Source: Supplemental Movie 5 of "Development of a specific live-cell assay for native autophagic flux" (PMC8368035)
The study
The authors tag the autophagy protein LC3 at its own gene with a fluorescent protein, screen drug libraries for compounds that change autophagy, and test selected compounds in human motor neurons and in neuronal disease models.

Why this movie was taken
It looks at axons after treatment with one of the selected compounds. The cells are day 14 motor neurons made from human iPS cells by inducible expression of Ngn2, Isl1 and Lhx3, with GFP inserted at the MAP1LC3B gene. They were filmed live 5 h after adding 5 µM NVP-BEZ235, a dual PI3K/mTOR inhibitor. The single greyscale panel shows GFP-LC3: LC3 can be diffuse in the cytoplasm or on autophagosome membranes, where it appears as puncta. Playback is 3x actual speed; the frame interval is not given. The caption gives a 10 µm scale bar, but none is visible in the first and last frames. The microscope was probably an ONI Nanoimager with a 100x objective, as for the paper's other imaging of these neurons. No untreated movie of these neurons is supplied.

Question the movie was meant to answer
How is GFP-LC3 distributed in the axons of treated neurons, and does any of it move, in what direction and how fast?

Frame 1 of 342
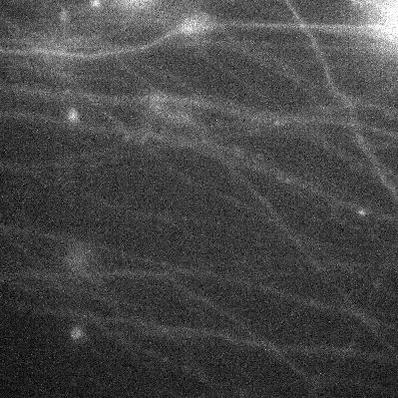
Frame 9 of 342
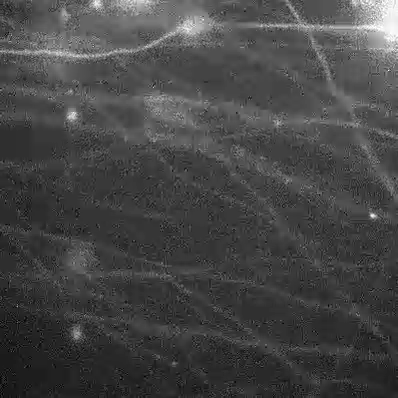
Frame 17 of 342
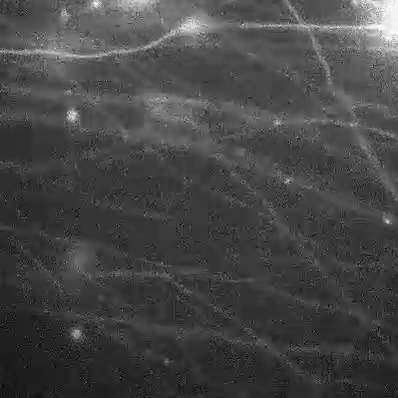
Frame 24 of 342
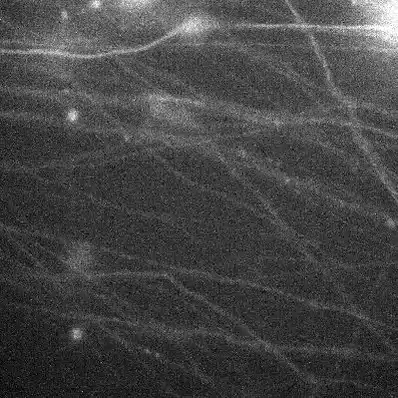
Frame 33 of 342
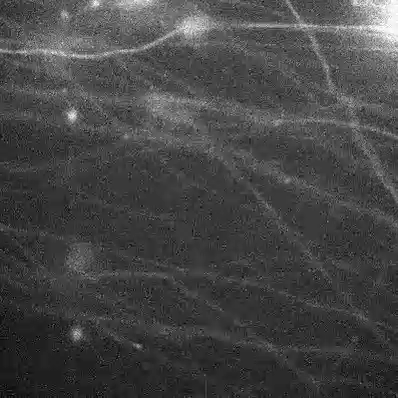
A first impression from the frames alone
After meeting, the pair keeps the faster member's pace. The rear punctum closes on a slower one, they become one spot near frame 30, and that spot continues at about the rear punctum's rate with no second spot seen left behind. If the front vesicle is still present, its transport speeded up on contact, which suggests towing, membrane fusion or shared motors rather than random overlap. It could also have dimmed or left focus while the rear one passed.

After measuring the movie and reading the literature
Two LC3 spots meet, then travel together
In one event in one human motor-neuron axon, a bright autophagy-marker spot catches a dimmer one, the dimmer one speeds up, and for roughly a second (estimated) the two move on nearly touching with none left behind; whether meeting caused this is untested.

What is missing comes first: this is one event in one axon, with no raw frames, no second organelle marker and no scored set of encounters. Cause, towing and fusion are therefore untested.

A faint LC3 spot on a lower axon is caught by a brighter one behind it. The first reader said they become one spot that keeps the faster member's pace. Both run the same way on the same line from frame 1, and the gap closes from 22 px to about 5 px by frame 30. No spot remains where the front one should be had it kept 0.6-1.0 px per frame (9 of 9 frames), while an injected spot of its brightness is recovered (6 of 6). The pair keeps roughly the summed light on average. So the dimmer spot did speed up, from 0.6-1.2 to about 2.2 px per frame.

Two parts change. First, the pair is usually elongated: light ahead of the bright peak exceeds light behind it in 11 of 11 frames from 32 to 44, against 6 of 9 when the bright spot was alone, with a far larger mean difference. The simplest reading is that the dimmer spot is still in front. Against this, the shoulder is weak in frames 34, 39 and 41, flux is near one-spot level in 29, 30 and 35, and by 46-47 the order is lost, as a late pass would give.

Second, the front spot was already accelerating in frames 24-29, when peaks were 11-8 px apart, about 1 µm if Movie 4's scale applies. The fast pace lasts only to frame 36; the pair then moves at 1.27 px per frame, like the front spot's early rate. "Keeps the faster pace" holds for about seven frames.

LC3 spots change speed alone: a single punctum drops from about 2 to under 0.5 px per frame. The other meeting I followed in this movie shares one spot for some 20 frames and then separates, longer than our pair can be watched. Movie 4's overlapping tracks could not be scored.

The source paper cites this movie only for abundant small axonal puncta. The nearest opened paper reports many axonal autophagosome-endolysosome encounters and about 0.7% fusion; what remains new is one LC3-LC3 encounter with speeds. I score a real but probably ordinary encounter: independent similar runs 55%, tether or shared motors 25%, fusion 10%. Raw frames, a lysosomal marker and tens of encounters compared with unpaired spots would decide.

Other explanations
Rear spot passes early and front is left behind: against, no spot at slow-pace trailing positions in 9 of 9 frames, injected spot recovered 6 of 6. A late pass at 45-47 is not excluded: order and brightness there fit it.
Front dims or leaves focus: against, pair flux stays near the two-spot sum on average; for, frames 29, 30 and 35 fall near one-spot flux, and shoulder is weak in 34, 39 and 41.
Front returns to its early pace (1.38 px/frame) and overlaps by chance: predicted positions are within 2 px of the bright spot in frames 34-44, so flux and absence of a trailer cannot exclude it; against, the leading excess and the 2.34±0.16 centroid speed in 29-36.
Membrane fusion: for, summed light, brighter peak; against, elongation in most frames, strongest at 42-44. No second marker, untested.
Towing or collision: for, pair stays close through fast and slow phases; against, acceleration began before the spots were close; one event; the other pair in this movie separated.
Compression ghost or blur making the shoulder: against, the same spot alone is symmetric; not excluded in 38-44, which are heavily compressed.

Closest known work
Nearest opened: PMC12005456, Neuronal Autophagy by the Numbers. Axonal autophagosomes can encounter about 270 endolysosomes per trip, with about 2 fusions predicted, 0.7% per encounter. Same: moving axonal autophagy organelles meet often and rarely fuse. Differs: autophagosome-endolysosome, primary hippocampal neurons plus model; the summary does not follow speed through an LC3-LC3 meeting. What is left as new: only one tracked LC3-LC3 encounter with speed before and after. Its primary paper PMC9634976 could not be opened, so that may already be shown there.
PMC3171170 (opened): live homotypic fusion of Atg16L1 precursors in HeLa, increased by rapamycin or starvation. Differs: LC3-negative precursors, not axons.
PMC5235353 (opened): autophagosomes fuse with late endosomes and gain dynein-Snapin transport; joining can change motility. No pair event in passages read.
PMC10304398 (opened): EGFP-LC3 in human iPSC neurons pauses and reverses; supports spontaneous speed change.
PMC12005423 (opened): axonal autophagosomes and endosomes travel separately under normal conditions.
PMC6823667 (opened): cargo crowding review; no match to collision terms.
PMC6890474 (abstract only): RNA granules hitchhike on lysosomes; different cargo.
PMC4427784: not openable.

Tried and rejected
Rejected drift and a global frame-timing fault: the lone right-hand punctum keeps moving in frames 8-15 and slows at 17-27 while the pair does not follow it. Rejected speeds from frames 7-16, nearly frozen by the encoder. The model comparison with front pace scaled to the rear's is not decisive because the rear itself slows after 36; replaced by absolute-pace positions with an injected-spot control. Frame 17 (front fit 90.8, sep 6.7) and the frame 34 and 39 separations (16.2 and 9.9 px) are outlying fits; 34 and 39 were left out of the leading-spot slopes. Soma direction unknown, so retrograde or anterograde is not claimed. Movie 4 encounters could not be scored.

